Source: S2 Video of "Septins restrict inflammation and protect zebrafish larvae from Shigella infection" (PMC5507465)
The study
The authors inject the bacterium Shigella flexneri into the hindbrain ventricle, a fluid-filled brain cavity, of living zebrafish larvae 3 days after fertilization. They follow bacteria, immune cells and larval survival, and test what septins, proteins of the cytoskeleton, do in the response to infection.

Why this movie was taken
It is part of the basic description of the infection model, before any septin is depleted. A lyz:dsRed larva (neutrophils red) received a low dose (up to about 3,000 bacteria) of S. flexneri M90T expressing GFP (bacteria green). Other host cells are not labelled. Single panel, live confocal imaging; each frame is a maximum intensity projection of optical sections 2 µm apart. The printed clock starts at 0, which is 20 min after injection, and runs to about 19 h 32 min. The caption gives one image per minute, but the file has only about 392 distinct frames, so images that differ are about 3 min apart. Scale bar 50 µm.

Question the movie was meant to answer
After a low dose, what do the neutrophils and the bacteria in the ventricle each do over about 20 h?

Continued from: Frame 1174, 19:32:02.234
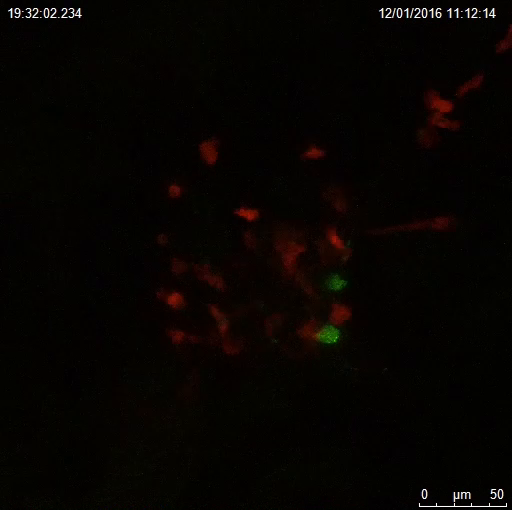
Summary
Neutrophils enter the fluid-filled ventricle, engulf non-motile *Shigella* and hold the infection in check without visibly clearing every bacterium. At clock 0 (20 min after injection) bacteria form two large masses and a thin streak, with only two neutrophils in view. By 1 h 32 min about 25 neutrophils have gathered, reducing the first mass to remnants. They then shift to the central mass, whose visible GFP falls to about a quarter by 4 h and then stalls until 5 h. Recruitment is renewed from about 6 h 40 min, so containment comes in waves. A bacterial group at the flank, visible from about 4 h 30 min, rebounds at about 8 h 36 min, packs into cell-sized bodies from about 9 h 26 min and gains about sixfold in GFP by 13 h, while the core does not brighten. From about 12 h, motile neutrophils crawl among these bodies and some carry GFP; at 14 h 30–34 min they dismantle one. Flank GFP then falls, and the neutrophil cluster loosens after about 16 h 46 min. At 19 h 32 min two compact GFP bodies remain among scattered neutrophils.

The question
After a low dose, neutrophils arrive within the first hour or two, cluster on the bacteria, take some up, stay for many hours and then begin to disperse. Bacteria lose more than 90% of their visible GFP by about 9 h, partly recover at the flank to roughly twice that minimum by 13–14 h, then decline again and end mainly in two cell-sized bodies; they never spread across the ventricle. The movie answers clearly for these overall behaviours: compare 0, 1 h 32 min, 8 h 44 min, 13 h 06 min and 19 h 32 min. GFP retained inside crawling neutrophils at about 14–16 h best supports uptake. It answers only partly for mechanism. Quenching, bleaching, depth, covering by neutrophils and dispersal also lower GFP, so killing is not proven, and the flank rise could mix growth with bacteria moving into view. One larva without neutrophil depletion cannot show that neutrophils cause containment or survival.

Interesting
1. Bacteria build up in cell-sized, sometimes ring-shaped bodies lacking dsRed (9 h 26 min to the end), and neutrophils later take one apart (14 h 30 min). A protected intracellular niche may let bacteria grow until neutrophils scavenge the host. Fairly sure of the rise and of the dismantling, unsure of the host: macrophages, ventricle-lining cells, clumps or neutrophils that lost dsRed. Replication in macrophages and non-immune cells, and neutrophil scavenging, are known in this model (PMC3764221). Test with macrophage and neuroepithelial reporters, a bacterial growth and viability reporter, and bacteria lacking type III secretion.

2. Rows of matching ovals (first at 3 h 36 min, then 5 h, 6 h 20 min, 10 h 12 min, 11 h 28 min and as late as 17 h 56 min), each gone within about two minutes, suggest ventricular fluid carries detached neutrophils and smaller fragments. Fairly sure of transport, unsure whether the cells are alive. Flow in zebrafish ventricles is attributed to cilia and heartbeat (PMC12344991). Test with fast single-plane imaging, tracer beads, a death dye and mutants lacking motile cilia.

3. Neutrophils attack the masses in sequence and return in waves, with flank bacteria engaged intermittently. Swarm signals may start, stop and restart locally. Moderately sure of the pattern, unsure of the cause, since depth and fluid transport alter apparent numbers. Test by tracking neutrophils in 3D while blocking leukotriene B4 signalling, and by comparing injection of heat-killed bacteria.

